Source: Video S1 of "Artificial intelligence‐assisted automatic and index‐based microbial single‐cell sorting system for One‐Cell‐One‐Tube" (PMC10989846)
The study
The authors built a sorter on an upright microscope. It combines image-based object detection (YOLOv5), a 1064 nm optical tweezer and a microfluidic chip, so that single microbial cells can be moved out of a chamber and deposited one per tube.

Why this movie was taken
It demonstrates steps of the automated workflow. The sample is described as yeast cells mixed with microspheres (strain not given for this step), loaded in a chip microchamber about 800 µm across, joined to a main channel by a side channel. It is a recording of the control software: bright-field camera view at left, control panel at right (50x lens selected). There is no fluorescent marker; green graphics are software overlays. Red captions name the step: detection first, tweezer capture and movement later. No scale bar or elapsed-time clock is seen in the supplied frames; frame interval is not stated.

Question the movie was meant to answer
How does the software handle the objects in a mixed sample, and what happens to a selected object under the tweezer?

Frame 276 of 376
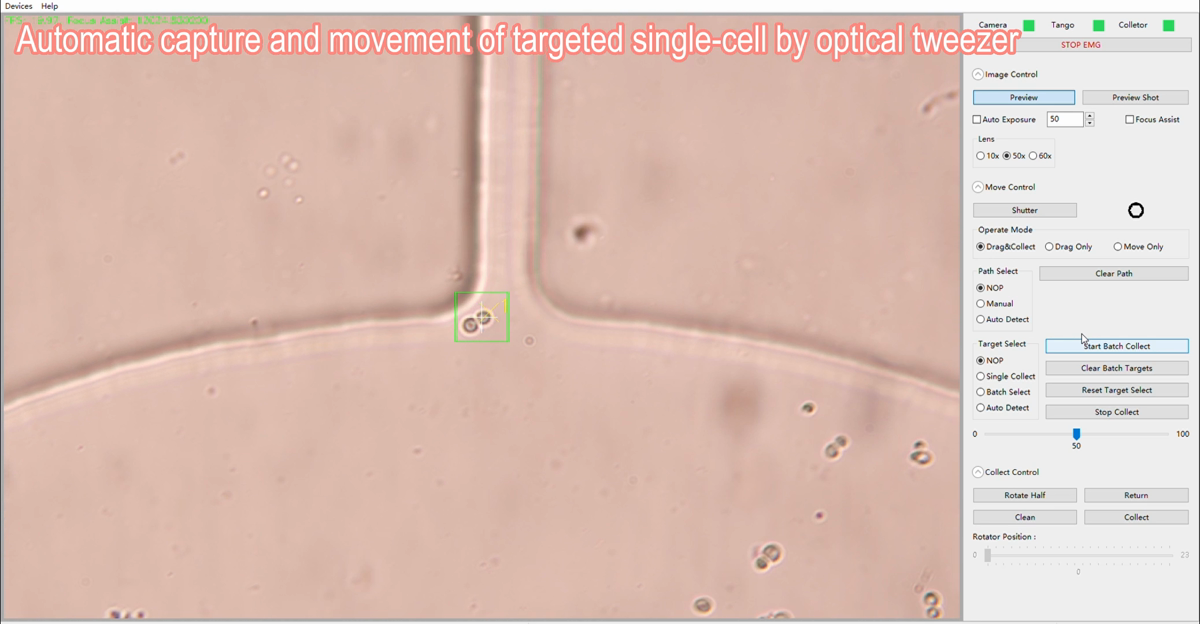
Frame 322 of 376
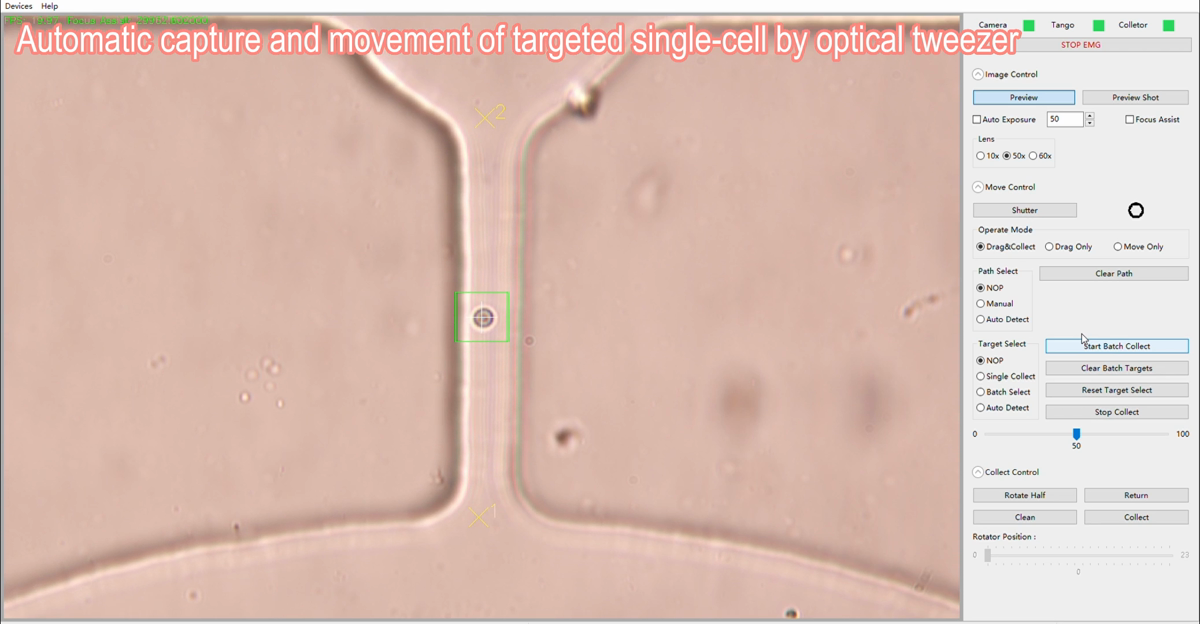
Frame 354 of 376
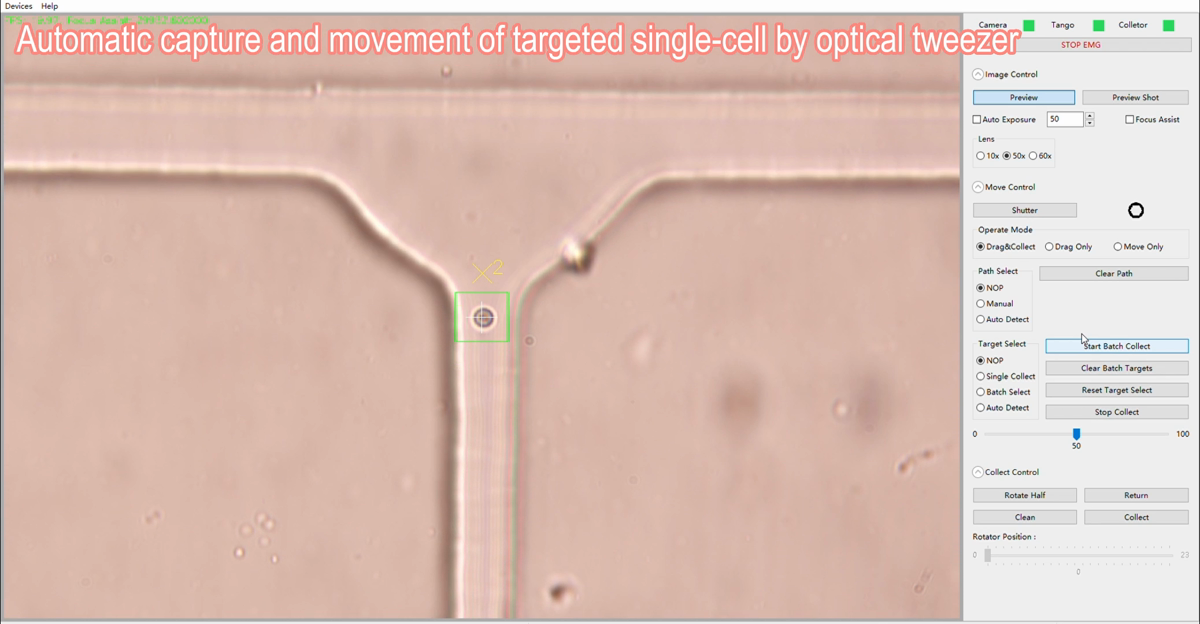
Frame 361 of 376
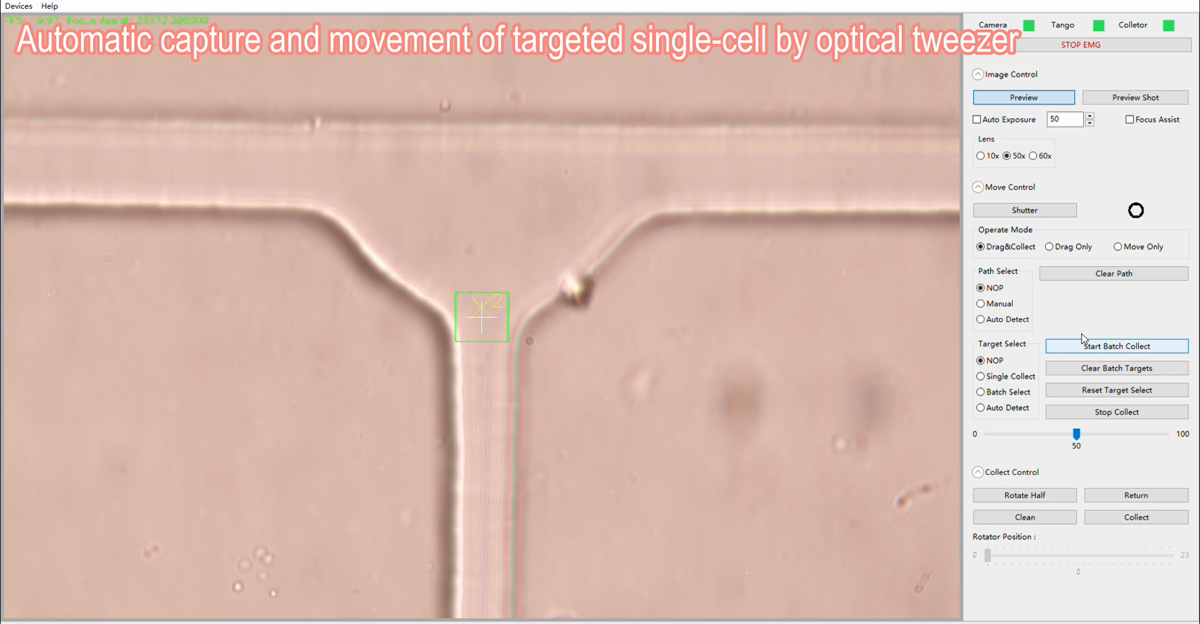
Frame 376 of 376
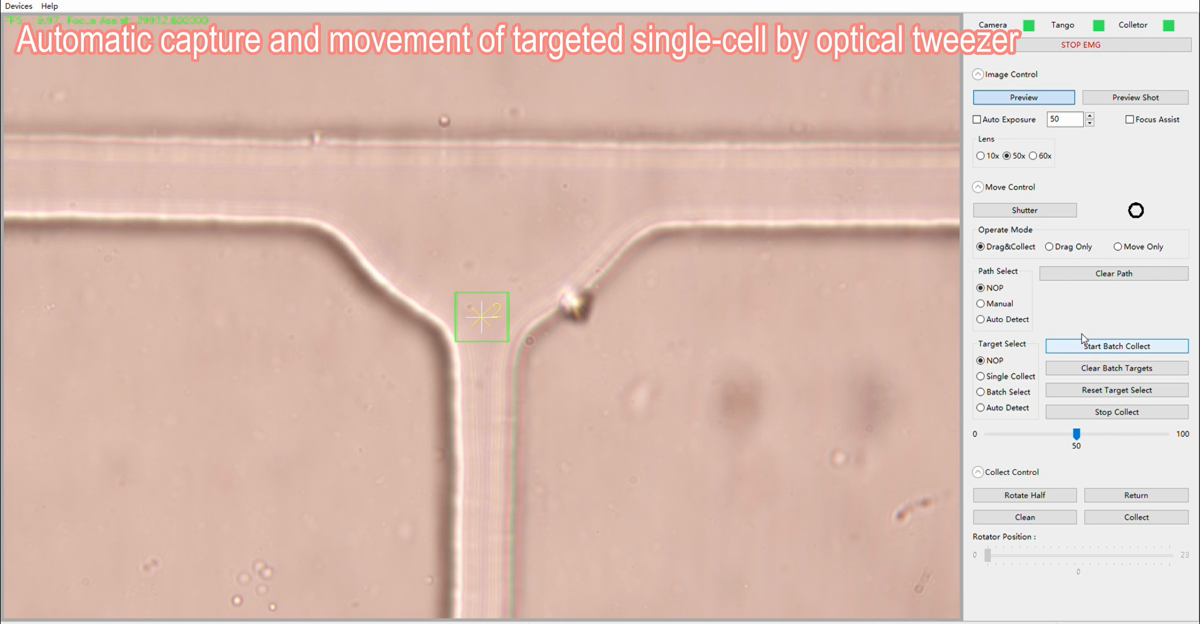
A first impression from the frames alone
Trailing doublet abruptly becomes one broad round outline and stays that way. Seen: two bodies lie along the channel at frame 311. By frame 322 one rounder, broader, bright-rimmed outline sits on the crosshair, and it persists at 333, 343 and 354. The notes place the switch within about two frames, at unchanged towing speed. Inference: the doublet probably tips upright along the beam, so light-driven alignment beats the drag that had laid the partner downstream. Partner loss out of focus remains possible. A two-cell target can therefore pass for one cell in bright field just before collection, which matters for one-cell-per-tube sorting.

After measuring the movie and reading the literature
Trapped yeast pair tips upright mid-tow
In one recorded tow, a pair of yeast cells dragged flat by a laser trap suddenly looks like one round cell, most likely because the pair tips end-on along the laser beam, so two cells look like one just before collection.

What cannot be tested comes first: this file has one tow, no focal stack, no stain and no count of what was delivered. The only other movie holds no cells. Everything below is n = 1 of 1.

The sorter picks out two touching yeast bodies as one numbered target. The trap holds the smaller. The shutter icon changes at frame 141 and the stage rests until about 151, yet the pair already lies flat. It stays flat across the chamber and swings to trail behind when towing turns along the side channel.

Between frames 313 and 315 this changes. In 314 the rear body is nearer the trap and fainter; in 315 one round outline sits on the crosshair and stays so to 355. The long axis falls from 32 to 20 px. The new outline is about 19.5 px wide, against 12.9 for the gripped body and 15.8 for the partner, and wider than the free round bodies measured apart from those taken as beads. Stage speed and wall sharpness do not jump, and 314 is not a plain blend. The observation is confirmed.

Did the partner fall off? Nothing cell-like appears behind or ahead in frames 314-322. A pasted partner is detected unless very strongly blurred; small residuals ahead at 323-324 were not traced. Loss alone would leave a narrower outline, but a cell shifted in depth can look wider and I could not calibrate that. The likeliest reading, about 83%, is that the pair stands end-on along the beam. That is inferred.

One part of the first reading fails: drag was not what kept the pair flat, since it lay flat with the stage still. Drag fits only its direction in the plane. The delay before tipping is unexplained; floor contact and the weak axial grip of an NA 0.7 lens are guesses.

The source paper does not mention this. Figures 2, 3, 5, 6 and 7 were viewed; none shows a flip, and Fig 7B boxes touching pairs as one. Its single-droplet efficiency was measured with microspheres. The physics is in print: PMC6187562 reports that yeast with an attached daughter aligns with the beam, and PMC6911073 reports this for E. coli. What remains is the late, abrupt switch. It is a modest caution: a round image near the exit does not prove one cell, though here the pair was already visible at selection.

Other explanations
1) Partner lost, gripped cell then shifts in depth and looks wider (about 9%). For: single outline; widths are not depth-calibrated. Against: in 314 the partner moves toward the trap; nothing seen behind or ahead. A cell far out of focus is not excluded. 2) Partner detaches and is drawn into the trap, stacking as a separate cell (about 5%): same image, still two cells. Against: contact was kept from 141 to 313. 3) Focus jump or splice (about 2%): wall contrast and stage step are continuous. 4) Swelling or fusion (under 1%): too fast.

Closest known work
PMC6187562 (opened): states that non-spherical objects align their long axis with the beam, and reports it for S. cerevisiae with an attached daughter (Fig 2G-J, Video S1). Same: yeast pair, beam alignment, isolation chip. Differs: there alignment is the usual trapped state; here the pair is towed flat for about 170 frames and then switches within about two frames at constant stage speed. Left as new: only that late switch, n = 1, and its consequence for counting cells by eye. PMC6911073 (opened): E. coli in one stationary beam orient along the optical axis. PMC10989846 (source, opened): silent. PMC5712812 (not opened): trapped yeast in a microfluidic system.

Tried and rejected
Plain frame blend for 314. Focus jump or splice. Partner left in the channel; faint patches behind travel with the wall and are wall texture. Two bodies at release: dark disc then blurred lobe, not decisive. Whole-field focus change at laser onset: neighbours keep their size from 139 to 142, so the sharpening there belongs to the target; this gave no usable calibration of size against depth. A check had a wrong crop and a check failed; neither is used. At thr 12 the width measure gave 17.2 and 16.8 px for the gripped body (308, 311) and 22.8 for the partner (311), outliers from the touching contour or wall; thr 25 is quoted instead.

